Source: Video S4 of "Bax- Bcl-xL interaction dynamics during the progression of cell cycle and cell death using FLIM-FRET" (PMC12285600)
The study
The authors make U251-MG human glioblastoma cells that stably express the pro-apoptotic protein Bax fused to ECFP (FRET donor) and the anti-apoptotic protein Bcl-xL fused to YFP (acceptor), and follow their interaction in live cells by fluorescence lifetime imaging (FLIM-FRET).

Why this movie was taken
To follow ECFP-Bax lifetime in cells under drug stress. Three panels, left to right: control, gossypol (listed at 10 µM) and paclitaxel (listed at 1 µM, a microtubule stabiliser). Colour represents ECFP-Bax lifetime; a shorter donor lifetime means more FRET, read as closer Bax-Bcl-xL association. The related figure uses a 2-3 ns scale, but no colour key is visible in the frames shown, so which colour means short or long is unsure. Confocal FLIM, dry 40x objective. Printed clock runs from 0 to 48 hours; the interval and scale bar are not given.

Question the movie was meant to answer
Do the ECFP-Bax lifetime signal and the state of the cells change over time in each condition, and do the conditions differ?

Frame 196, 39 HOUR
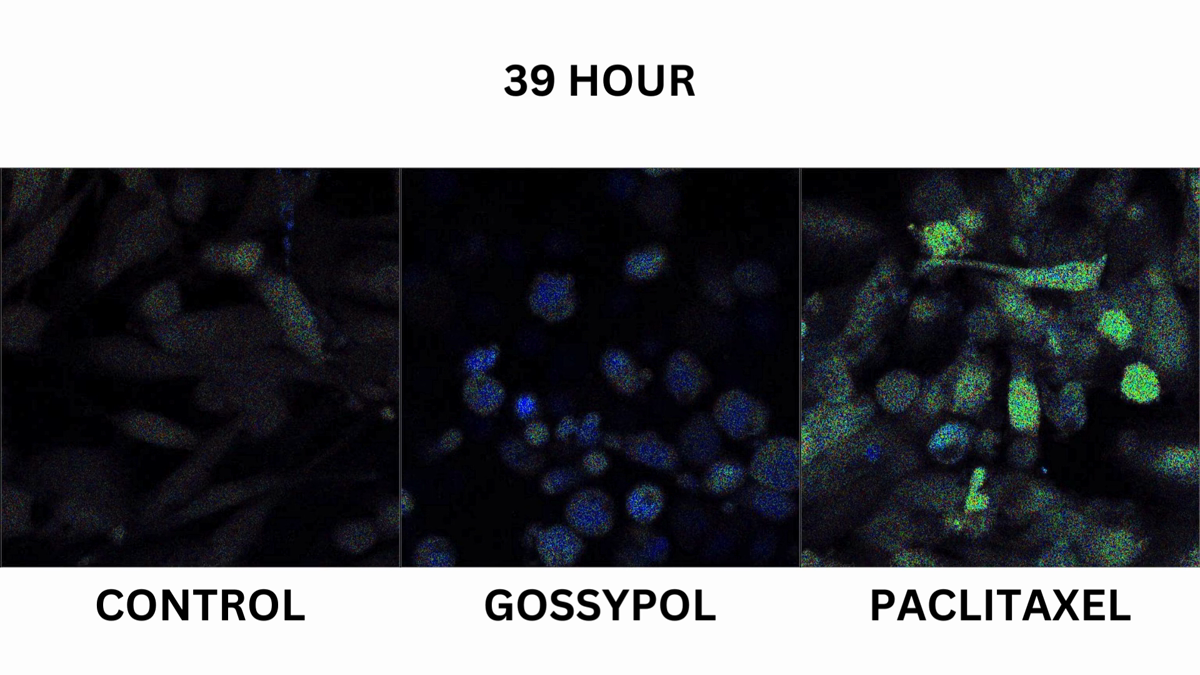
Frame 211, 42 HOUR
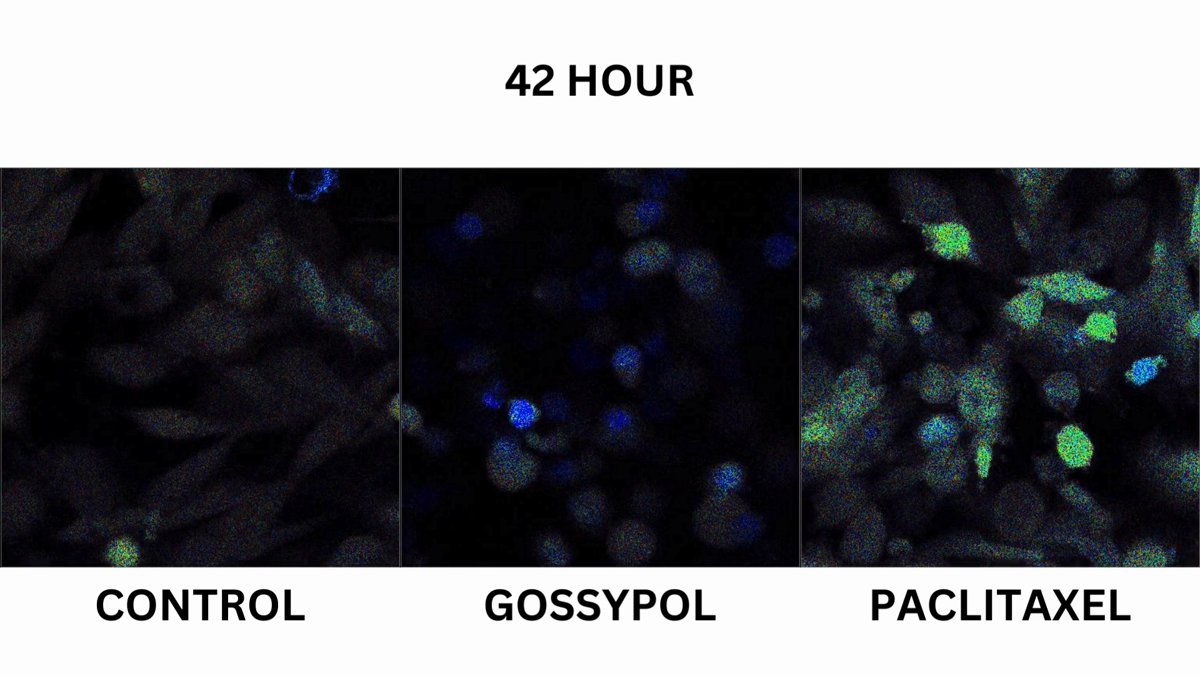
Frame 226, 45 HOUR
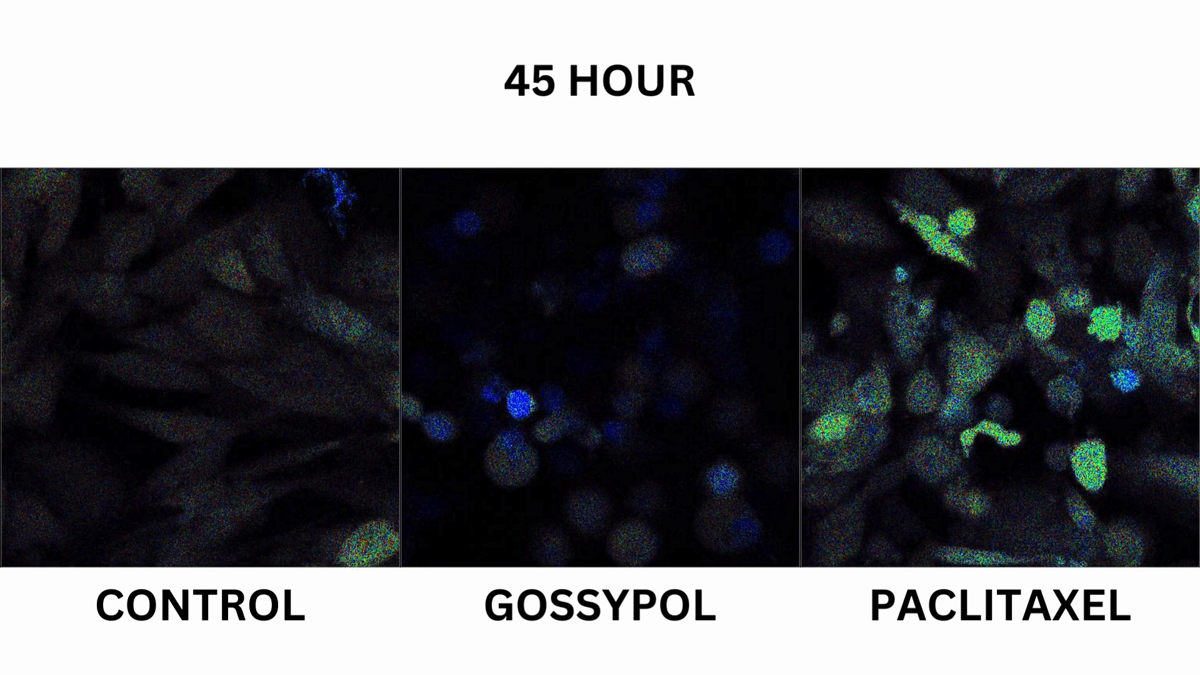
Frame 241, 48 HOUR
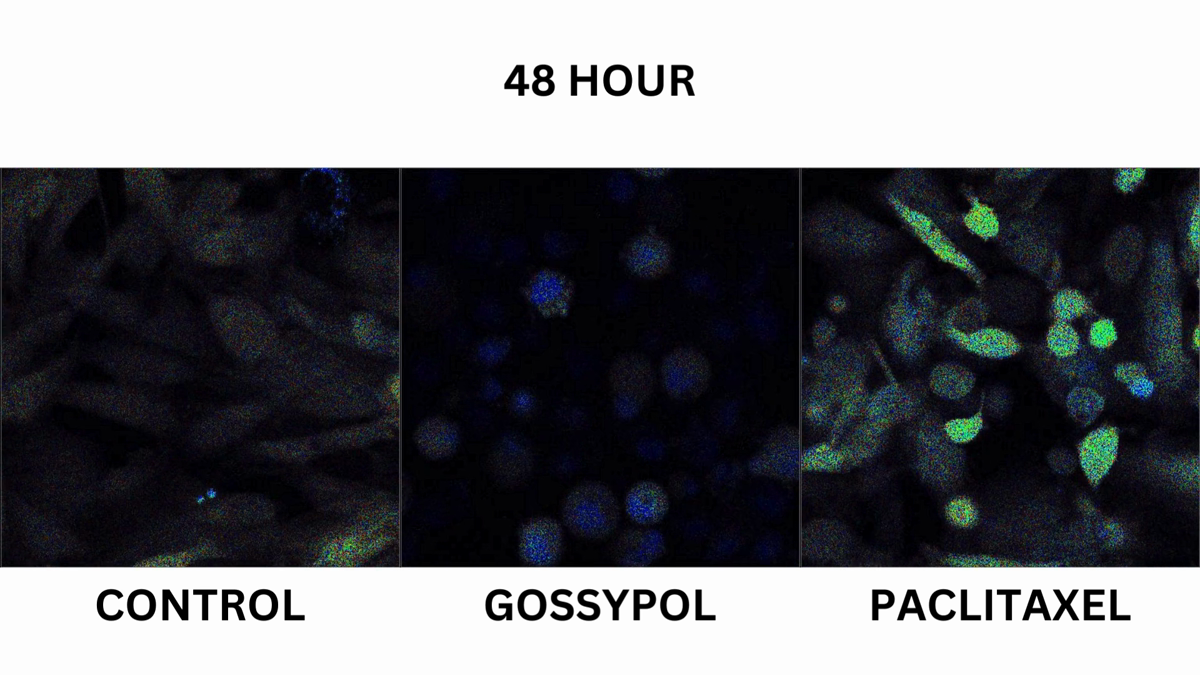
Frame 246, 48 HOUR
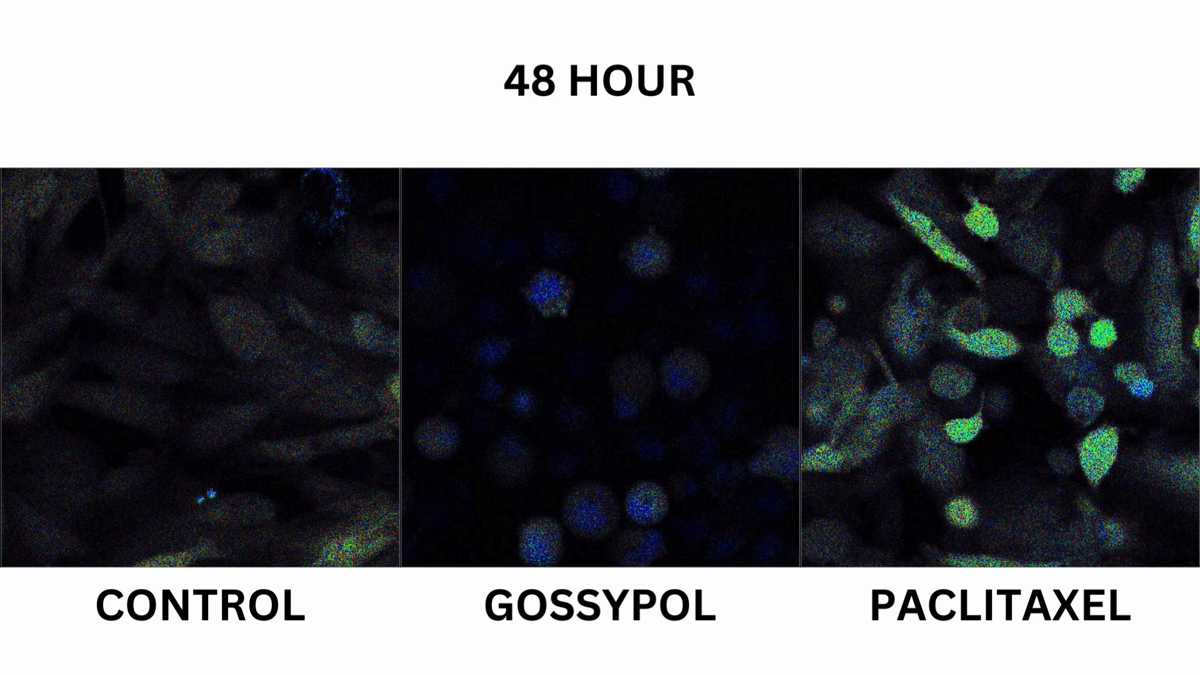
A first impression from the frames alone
Late gossypol bodies split into strongly shifted bright remnants and large dim spheres with near-baseline lifetimes. Seen: after a drift in one direction, the 42-48 h views contain large, dim, smooth spheres with mixed lifetimes more like the start, alongside bodies still strongly shifted. At 48 h both kinds of sphere lie in one field. Inference: if drug fluorescence or autofluorescence alone caused the shift, dim cells should be shifted most, yet some dim ones are shifted least. They could be leaky, swollen cells that lost whatever caused the shift, cells that never responded, or out-of-focus cells with poor fits. This within-field split could help locate the cause of the main lifetime signal.

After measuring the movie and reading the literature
Dying cells show mixed Bax lifetime colours
In one gossypol-treated field, a few large dim spheres late in the movie do keep a longer Bax lifetime colour than the compact bodies beside them, but the proposed bright-versus-dim split does not hold, a change of focus seems to mislead for some other cells, and the cause is untested.

The tests that would settle this cannot be run here: a z-stack, photon counts, donor-only or untransfected cells with gossypol, and dyes for DNA and leaky membranes. The one substitute, asking whether the large dim spheres become shifted at another time, came out against a pure focus explanation: 0 of 5 did so in a usable measurement.

Gossypol-treated cells round up and fragment. At 42-48 h, a few large greyish spheres lie among bluer, compact bodies; blue is 2.0 ns or less on the paper's key. Five spheres picked by eye read 2.3-2.44 on a relative scale where 0 h reads 2.52, so they are less shifted than neighbours but not quite back to the start. Smaller bodies are bluer at 45 and 48 h. The bright-versus-dim half fails: brightness is unrelated to colour at 42 and 45 h, and at 48 h dimmer bodies are bluer (rho -0.60, n=50), perhaps helped by blue haze.

Focus matters for other cells. Of eight bodies followed at fixed places, seven dimmed to about half or less by 42 h and six of those recovered by 48 h. All eight had longer pseudo-lifetime at 42-45 h and shorter again at 48 h, two of them barely changing on the first step. Shapes returned too. But they read only 2.08-2.26 when dim, and a sharpness score saw no change in the panel. Focus therefore explains intermediate bodies, not demonstrably the five.

Two of the five, A and C, carry a bluer cap or lump. Round gossypol bodies have a shorter core than rim in 12 of 12 at 18 h and 8 of 10 at 48 h, but 8 of 14 at 36 h; paclitaxel round cells do so in 2 of 11 at 18 h. A compact residue in a swollen outer part is my inference. Ballooning after apoptosis is known; an overlapping neighbour could look the same.

The cause of the short lifetime is untested. Bax-Bcl-xL FRET is the authors' reading of the average. Autofluorescence, drug signal and crowding remain open. Without background subtraction the bluest dim bodies reach 0.82-0.83, equal to a simulated 100-photon 1.96 ns signal, so colour alone cannot exclude ECFP-Bax.

The passages read do not discuss this split, and the image of Figure 5 was not available. The nearest opened paper found dying cells' lifetimes unchanged at a higher plane. What remains is one field's modest difference, worth a donor-only control.

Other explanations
Focus alone for all large spheres (30%). For: fading and recovery of tracked bodies; soft edges of B and C. Against: 0 of 5 spheres became strongly shifted at another time; A stays 2.24-2.34.
Poor fits from few photons alone (15%). Against: equal brightness, unlike lifetimes (42 h: B brightness 39, 2.40; blue body 45, 1.58).
Non-responding cells (15%). For: A's place reads 2.28 at 30 h, and (144,228)'s 2.24-2.30 at 30-39 h, so they may never have shifted strongly. Against: they lie in a dying field and all are below the 0 h value.
Leaky cells that lost the shifting agent (20%): compatible, untested; no dye.
Causes of the short lifetime, not exclusive: autofluorescence or gossypol-related signal in residues (40%); real Bax-Bcl-xL FRET, the authors' reading of the average shift (35%); crowding (25%). The argument that some bodies are too blue for 1.96 ns ECFP-Bax is weak: without background subtraction 3 of 3 dim blue bodies have blue fraction 0.82-0.83, equal to the simulated 100-photon value of 0.82 and above the 5-50 photon values of 0.58-0.76. A central, possibly nuclear, short lifetime would not suit Bcl-xL FRET, since YFP-Bcl-xL appears excluded from living nuclei, but no nuclear marker is shown here.

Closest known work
PMC6414199 (opened passages) is the nearest: FLIM-FRET of mCerulean3-Bcl-XL with Venus-Bim-Bad in MCF-7; round dying cells were imaged at a higher plane and had lifetimes very similar to live cells. Same: lifetime of Bcl-2 family pairs in dying cells and the focal-plane issue. Different: no gossypol, no late remnants, no core-rim difference. 
PMC5216131 (opened passages): apoptotic cells swell and balloon in secondary necrosis, or break into small bodies. Same: shapes. Different: no lifetime.
Left as new: only the lifetime colour difference between compact and outer parts of gossypol-killed cells, in one field.
PMC9829731 and PMC6537140: abstracts only, not opened; nuclear fluorescent-protein lifetime with DNA damage, and autofluorescence as a problem for FLIM-FRET. PMC12285600: source, opened.

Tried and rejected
My first conclusion, that the split is largely a focus artefact: withdrawn, because the spheres closest to baseline did not become strongly shifted at another time (0 of 5), and the 8 tracked bodies that did were never near baseline. Brightness as divider: no relation at 42 and 45 h, reversed at 48 h. 'Bluer than any ECFP-Bax could be': weakened by the unsubtracted values. A band-pass sharpness score did not register a focus change in this panel (0.14-0.17), which counts against the focus reading or shows the score is insensitive; I had no positive control for it. Edge width: unreliable. Saturation: negligible. Segmentation merges and splits overlapping bodies.

